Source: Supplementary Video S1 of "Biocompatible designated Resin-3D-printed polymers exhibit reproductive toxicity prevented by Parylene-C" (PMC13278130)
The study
The authors mature mouse oocytes in culture inserts printed from commercial resins, with or without a Parylene-C coating, and assess the oocytes. Some of the resulting eggs are fertilized in vitro and followed in culture.

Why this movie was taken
It is the in vivo control for the fertilization experiments, with no resin exposure. Mature (metaphase II) eggs were collected from the oviducts of superovulated CD-1 female mice, inseminated for 6 h, and fertilized eggs with two pronuclei were placed in KSOM medium under oil in an EmbryoScope+ time-lapse incubator. Greyscale transmitted light, no fluorescent marker. The 4 × 4 grid shows 16 wells, numbered 1 to 16, one embryo per well at the start. The clock in each panel is in hours, running from about 6.1 to 120.7 h; its zero point is not stated. No scale bar.

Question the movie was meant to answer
How do embryos from in vivo matured eggs develop under these culture conditions, how far does each get, and when?

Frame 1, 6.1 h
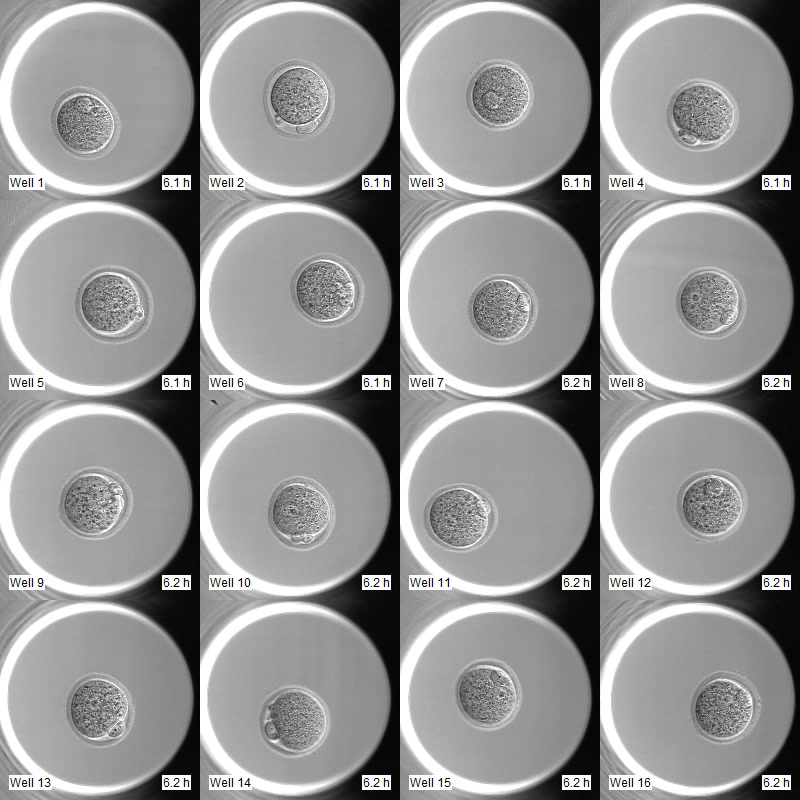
Each well holds a one-cell mouse embryo that has not yet cleaved: all 16 are single, round, granular cells inside an intact zona pellucida, the glycoprotein coat that keeps the later blastomeres together. Small bodies sit between the egg surface and zona in many wells (clearly in 2, 4, 10, 13 and 14). These are probably polar bodies, the discarded products of the egg's asymmetric meiotic divisions; some could be fragments. The larger outlines over the cytoplasm in wells 3 and 12 look like the bodies seen at the egg edge in other wells, so they are probably polar bodies lying above the cell, whereas the smaller ring inside well 8, which has its own body at the edge, may be a pronucleus. That meiosis is complete and two pronuclei are present rests mainly on the authors' selection.

In mouse zygotes generally, the parental genomes replicate in separate pronuclei and come together at the first mitosis. Stored maternal RNA and protein drive this stage, and major genome activation follows at the two-cell stage. Cleavage then partitions the cytoplasm without growth, before compaction, formation of trophectoderm and inner cell mass, cavity pumping and hatching.

With eggs matured in vivo and no resin exposure, this control tests how well fertilized eggs complete that sequence in KSOM. The 6.1 h reading would fit timing from insemination, though that is a guess.

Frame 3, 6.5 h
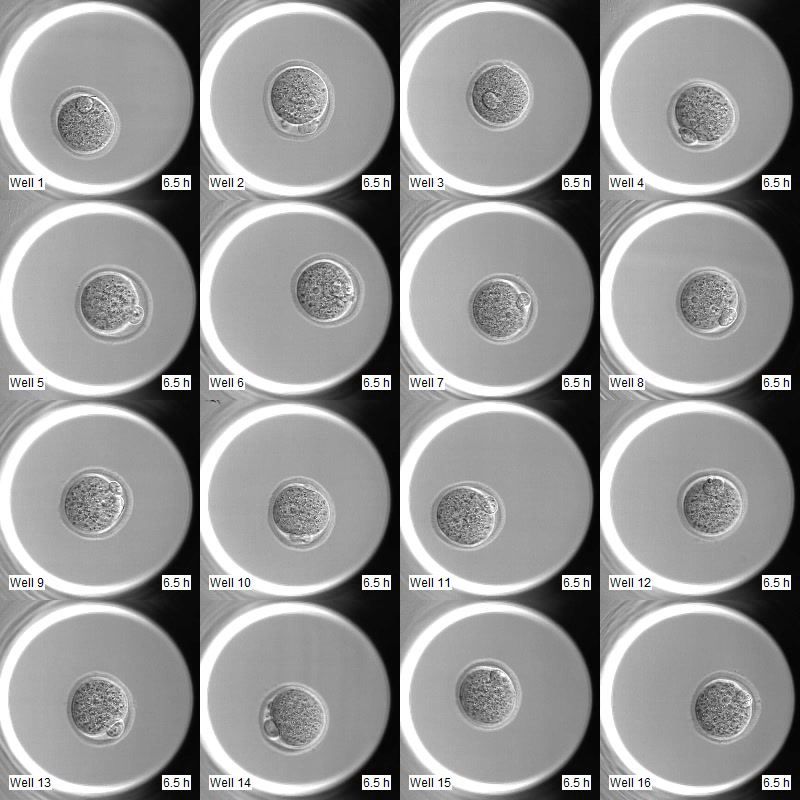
All 16 embryos remain uncleaved zygotes, so nothing in the cell cycle has visibly changed over these 24 minutes. The bodies at their surface change appearance: in wells 1, 5 and 7 an irregular or flattened body becomes a smooth, rounded one, standing out from the egg in 5 and 7. The granular texture of all 16 eggs softens together over the same minutes, so a small change in focus or tilt as the eggs settle explains at least part of this. A second polar body relaxing into a sphere as its cortical tension evens out could add to it, but the frames do not separate the two.

The bodies in wells 3 and 12 now have sharper rims, favouring polar bodies lying over the egg rather than pronuclei. The small ring inside well 8 persists, and faint rings inside the cytoplasm of wells 2 and 6 are similar pronuclear candidates, none yet secure.

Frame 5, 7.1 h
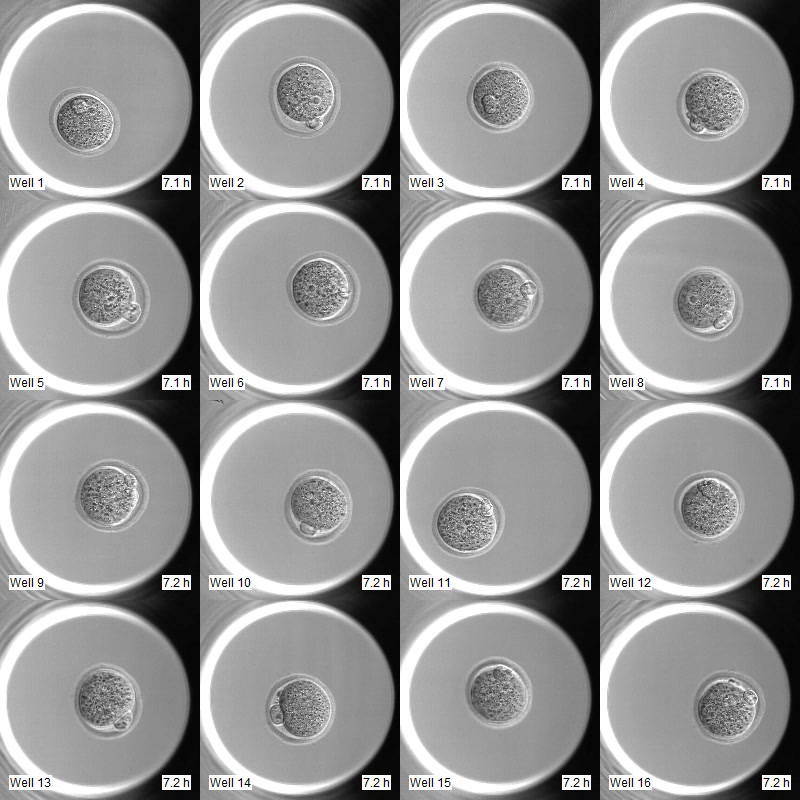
The zygotes are probably in early pronuclear stage, with no sign of the first mitosis: all 16 are still single, round cells. Small ring-like outlines within the granular cytoplasm, clearest in wells 2, 7 and 8 and fainter in 6, are plausible pronuclei. In wells 6 and 8 the ring persists over the interval, which argues against chance granule texture, though a vacuole remains possible and no well clearly shows a pair. In mouse zygotes generally, pronuclei enlarge by importing protein through a newly built envelope as they move inward and prepare to replicate DNA; neither growth nor migration can be measured here.

The bodies beside the eggs change appearance without a common trend: those in wells 10 and 16 look rounder, the one in 1 loses its smooth outline, and the one in 5 now looks like two overlapping bodies. Rotation or focus explains this mixture better than a general change in the polar bodies. Several embryos shift together with their zonae, probably passively.

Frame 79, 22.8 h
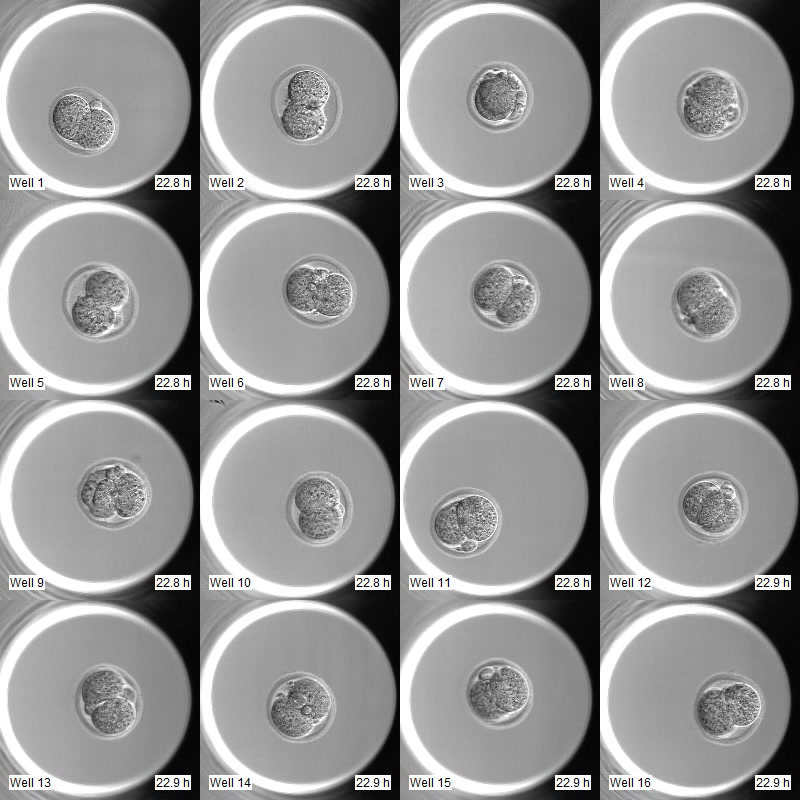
All 16 embryos have completed the first mitosis, and nearly in step: 14 cleave between about 16.2 and 17.1 h, well 1 follows by 17.5 h, and only well 9 lags, staying single until 20.3 h and dividing at 20.5 h. Eggs inseminated together thus ran the first cycle on almost the same schedule.

From 7 h to about 15 h, cytoplasmic rings are clear in several zygotes, including 6, 8, 11 and 16, and most have gone by 15.4 to 16.0 h, as expected of pronuclei whose envelopes break down for mitosis. Zygotes 1, 2, 5 and 6, misshapen for hours, become round in the last hour or so before cleaving, probably by mitotic cortical rounding, and an actomyosin ring then pinches the cell.

Cleavage is followed by a restless phase: for one to three hours many embryos, such as 2, 4, 6, 11 and 14, look as if they had three to five lobes, then settle into two smooth cells, so the lobes were probably transient blebs. Well 9, last to divide, is only now smoothing. Well 3 seems to hold one cell, but its diameter is about 0.8 of the zygote's, as expected for one of two equal blastomeres lying over its sister.

The two-cell embryos then pause, consistent with the long second cycle in which mouse genome activation generally occurs.

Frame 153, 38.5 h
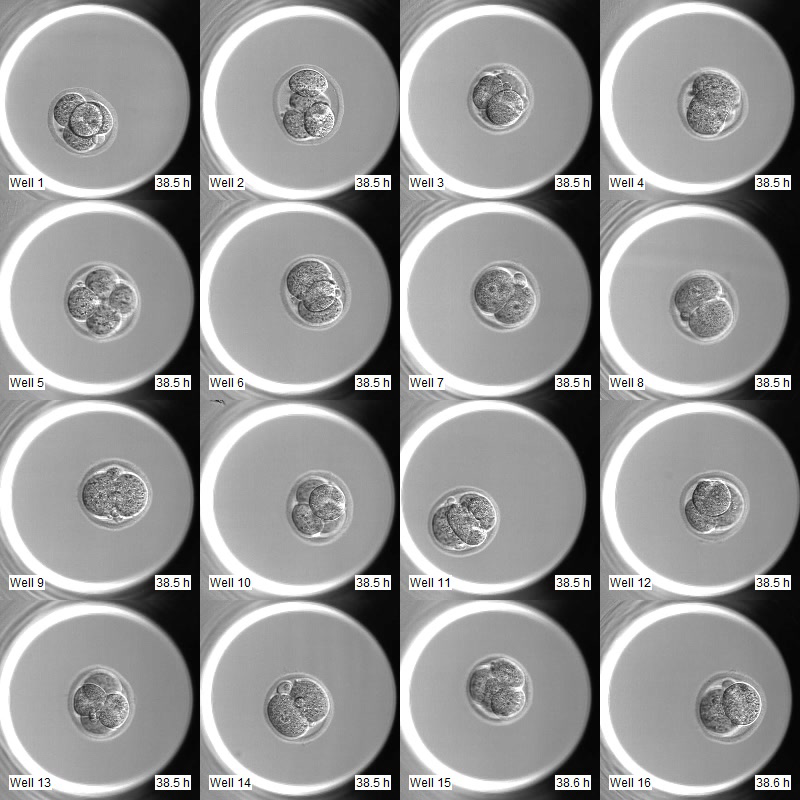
The embryos have come through the long two-cell interphase, and about ten have begun or finished the second mitosis, from well 15 at 36.4 h onward, with well 4 dividing now. Wells 1, 5 and 10 took about 20 to 22 h over this cycle, as expected for mouse embryos activating their genome and replicating DNA before a quick division; transcription itself is not visible here. Wells 5, 10 and 13 show four blastomeres, each smaller because cleavage adds no volume. Well 2 divides one cell by 37.7 h and the other at about 38.5 h, and well 6 holds one large and two small cells, so sister blastomeres divide out of step, a common feature of mouse cleavage.

Wells 7, 8, 9, 14 and 16 remain two-celled; in 7 each cell has a round nucleus with a probable nucleolus, so it is still in interphase. Wells 7, 8, 14 and 16 made their first division along with the rest, so the first division's timing does not fix the second.

Well 3 goes from one visible cell to several between 37.2 and 38.1 h, as its stacked blastomeres divide. Well 9's surface lobes gave way to two smooth cells by 25.4 h, so they were probably blebs.

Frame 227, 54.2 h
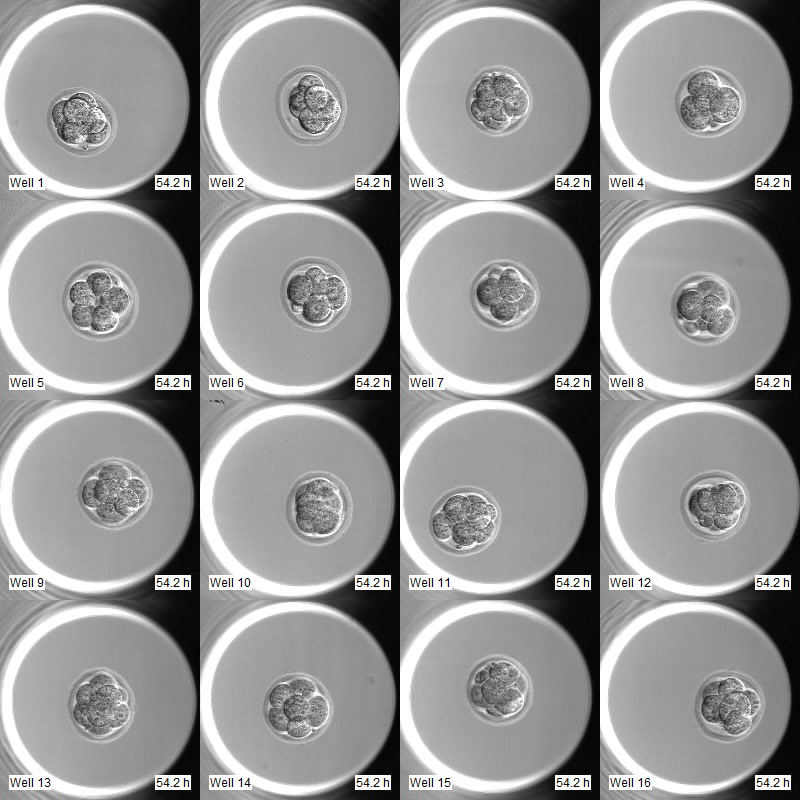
Most embryos have passed through the four-cell stage and are in or just past the third cleavage, with many now showing about five to eight smaller blastomeres. The last two-celled embryos caught up early: well 8 had divided by 41.1 h, while well 7 held one large and two smaller cells then and four by 43.8 h, supporting asynchronous sister divisions. Third cleavage begins in well 10 at about 47.4 h, then in 12, 3, 15 and 11 by 49.7 h, and reaches well 9 only at 53.6 h, so the spread among embryos has widened from about one hour at first cleavage, well 9 apart, to more than six. Well 4 still appears to hold four cells. Well 5 stayed four-celled for about 14 h, a cycle well short of its 22 h second one.

Blastomeres mostly remain round and distinct, as in uncompacted mouse embryos generally, where adhesion has not yet overcome cortical tension. Well 10, first to eight cells, differs: its cells press into flat contacts and its outline has smoothed since 51.7 h. This probably is early compaction, in which E-cadherin adhesion and actomyosin tension at the free surface enlarge cell contacts, though crowding or overlap could look similar.

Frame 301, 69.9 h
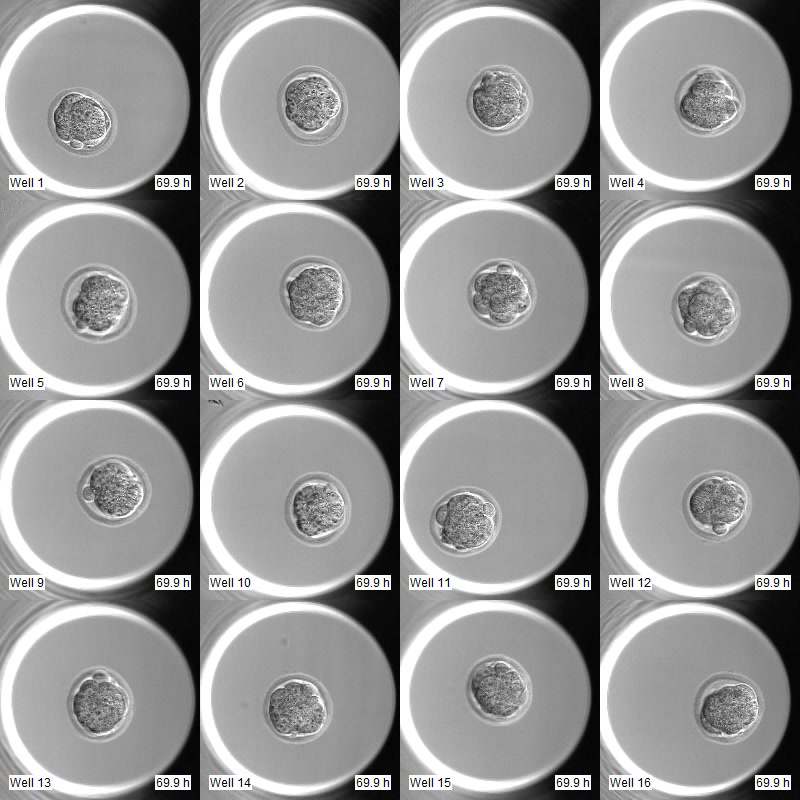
The embryos have compacted into morulae: adhesion now outweighs the tendency of blastomeres to round up, and nearly all 16 have lost most cell outlines in a denser mass. Well 5 goes from separate round cells at 54.2 h to an almost smooth ball by 58.7 h, whereas well 14 is still lobed then. In mouse embryos generally, E-cadherin contacts and cortical actomyosin drive this change as outer cells polarize.

Compaction is undone for an hour or more when cells divide. Well 2 is nearly smooth at 58.0 h, breaks up into separate bulging cells from 58.7 to 60.6 h, then smooths again by 63 h. Well 10 bulges at 56.7 h, about 9 h after its third cleavage began, and well 5 from 63.1 h, about 11 h after its own. These delays fit the divisions toward 16 cells, in which cells probably round up against their neighbours and then flatten again. Well 16 stays smooth from 59 to 64 h before bulging in turn. Well 8 remains the most lobed.

A rounded body stays outside the mass in well 9 from 62.1 h, with similar ones in 7, 11, 12 and 13; these could be excluded blastomeres or polar bodies. No blastocoel is visible yet.

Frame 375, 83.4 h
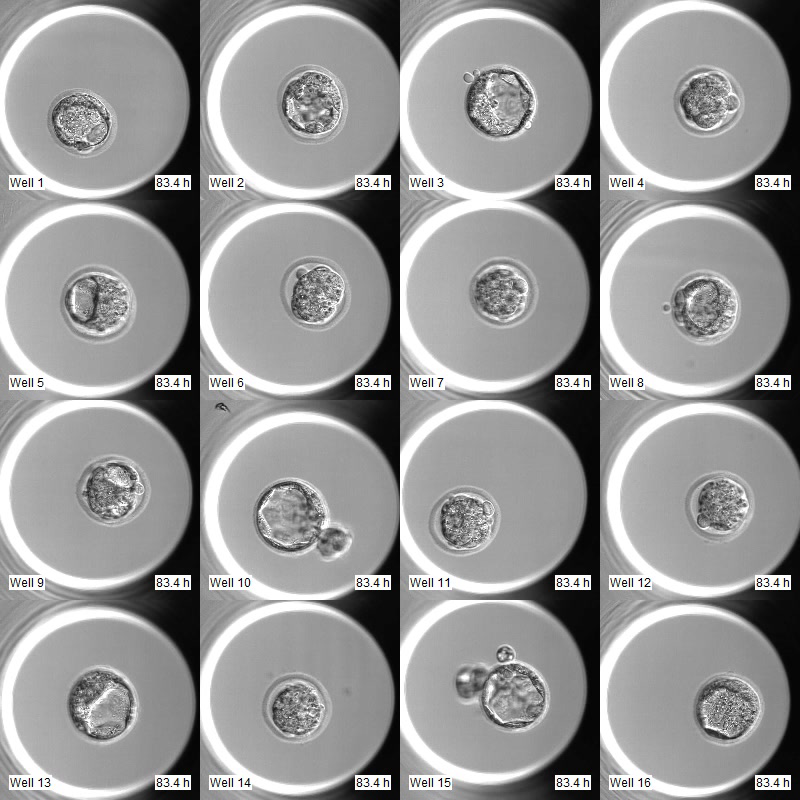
Most of the embryos are turning from morulae into blastocysts: the outer cells now behave as a sealed, pumping trophectoderm. A cavity appears in well 10 at about 71 h, in 15 at 72 to 73 h, in 3 by 74.7 h, in 8 by 77.2 h and in 5 and 16 by 79.0 h, with 2, 13, 1 and 9 following by 82.5 h. In mouse embryos generally, Na⁺/K⁺-ATPase draws water inward while tight junctions hold it. Wells 3 and 8 first show more than one cavity, consistent with small lumens merging.

In wells 10 and 15 the swelling embryo stretches and thins its zona, then lobes bulge outside it, probably trophectoderm herniating through narrow gaps, an early step of hatching. Well 10 is first: a lobe grows outside from about 77.2 to 78.1 h, is gone at 78.3 h as the embryo shrinks, and comes out again from 80.9 h after refilling. The hernia therefore seems to follow cavity pressure. Well 15's lobe is out by 79.0 h and stays. The small vesicles outside 3 and 8 may be cell blebs.

Well 8 shrinks between 83.0 and 83.4 h, probably through a leak in its epithelium. Once the most lobed, it still cavitated before many smoother embryos. Wells 4, 6, 7, 11, 12 and 14 lack a clear cavity.

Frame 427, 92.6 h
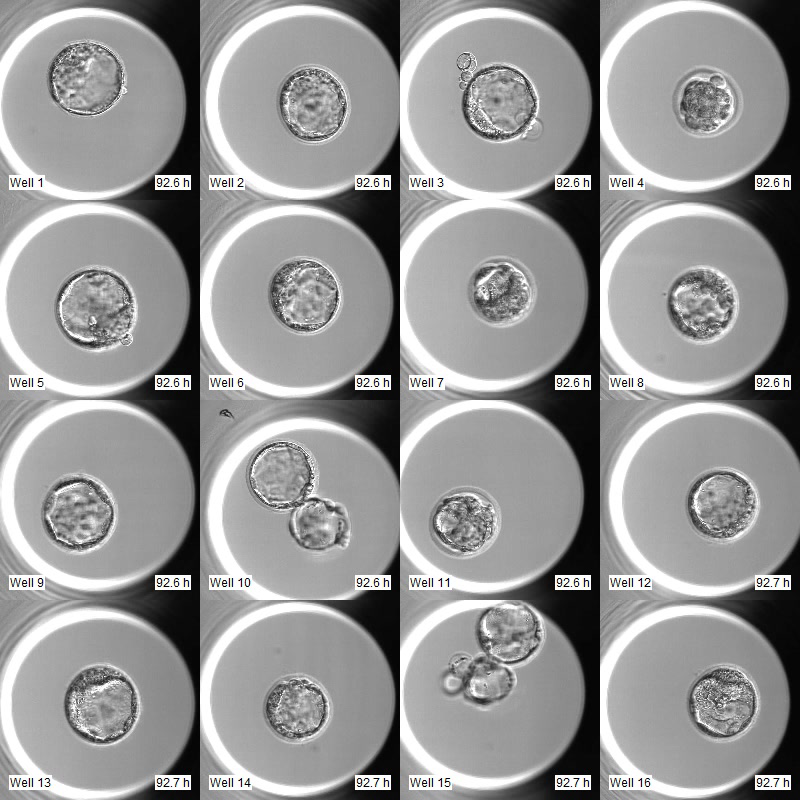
The late embryos are now sealing and pumping too, so 15 of 16 have formed a cavity. Fluid spaces open in well 14 at about 84 h, in 11 by 86.2 h, in 6 and 12 by 87.6 h and in 7 at 90.1 h; well 4 still lacks one. Well 12 begins with several small lumens that become one within about an hour, consistent with merging. Cavitation is thus spread over some 19 h so far, even in this control.

Earlier blastocysts keep filling: in well 5 the cavity grows from a side pocket to most of the embryo, thinning the zona. Leaks are fast and recoverable. Well 8 refills by 84.8 h, collapses harder by 85.2 h, losing its visible cavity, and has a clear one again by 87.3 h. Well 11's large cavity gives way to pockets in a shrunken embryo at 92.6 h. In well 9 a dense cluster stays at one side from 86.4 to 91.1 h, probably the inner cell mass, before the embryo shifts.

Wells 10 and 15 are hatching: the outside lobe grows into a large, partly fluid-filled sac joined through a narrow neck, giving a figure of eight. Cells and fluid probably pass through a small zona opening that holds them back. Well 3's outer vesicles have grown and some look granular, so they may be small trophectoderm hernias rather than blebs.

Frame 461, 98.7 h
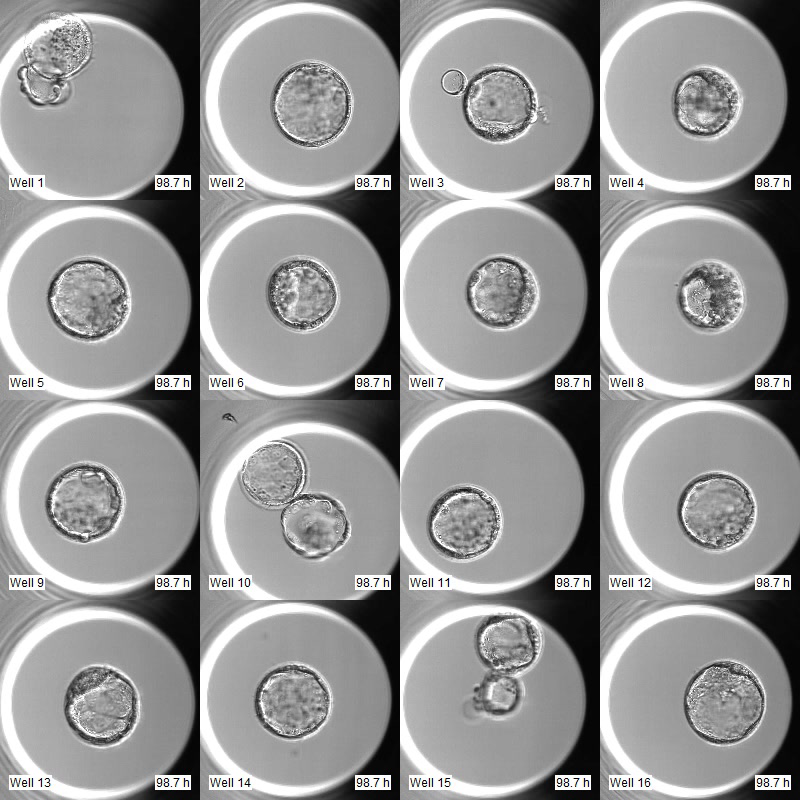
Well 4, the last, gains a fluid space between about 94 and 95 h and fills its zona by 97.8 h, so all 16 embryos have now built a sealed, pumping epithelium. Well 11's residual pockets swell and give way to one main cavity by 96.9 h, so its collapse was reversible, while wells 2, 14 and 16 swell and their zonae thin.

Filling still alternates with leakage: well 6 pulls away from its zona between 93.5 and 94.0 h and refills over the next four hours, and well 8 collapses by 93.1 h and stays contracted. Loss is thus much faster than filling. Repeated brief failures of trophectoderm junctions, perhaps during cell division, probably release the fluid.

Well 1 begins hatching at about 93 h with a small bulge that grows into a lobed sac. In well 10 the outer sac enlarges while the part inside shrinks, opening a gap beneath the zona, so the embryo is moving outward through the hole. Well 15's outer sac instead gets smaller, so escape can stall or reverse.

The vesicles outside well 5 multiply until about 96.4 h, then recede as the embryo itself contracts by 96.9 h. That favours small hernias pushed out by cavity pressure over autonomous blebs.

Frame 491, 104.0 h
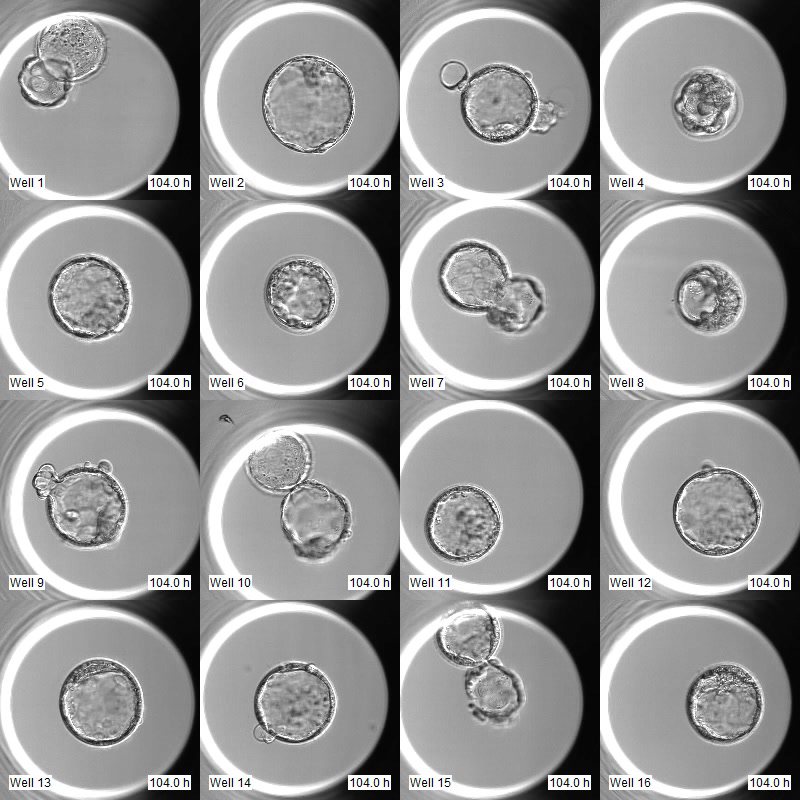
The blastocysts keep pumping fluid against the zona, and hatching spreads as trophectoderm is pushed through weak spots. Well 7 still fits within its zona at 101.3 h, has an outside bulge by 102.2 h and is a figure of eight by 103.1 h, so escape can begin within about an hour. Well 15's outer sac refills and well 10's keeps enlarging, now with a dense cluster at its far end, probably the inner cell mass already outside.

Well 9's hernias come and go with its size: vesicles are out at 99.6 h, small or absent from 100.4 to 101.2 h when the embryo is about a tenth smaller in outline, and out again from 101.5 h as it refills. This fits the pressure-driven hernias of well 5, although well 9 tumbles across its well meanwhile, which could hide a vesicle. Small protrusions also appear on 12 and 14.

Well 2 swells further and its zona thins, while well 4 contracts away from its zona by 100.6 h and well 6 at 103.5 h. Well 16 shrinks by 100.4 h and has only partly refilled, so the control blastocysts continue to leak and recover on independent schedules.

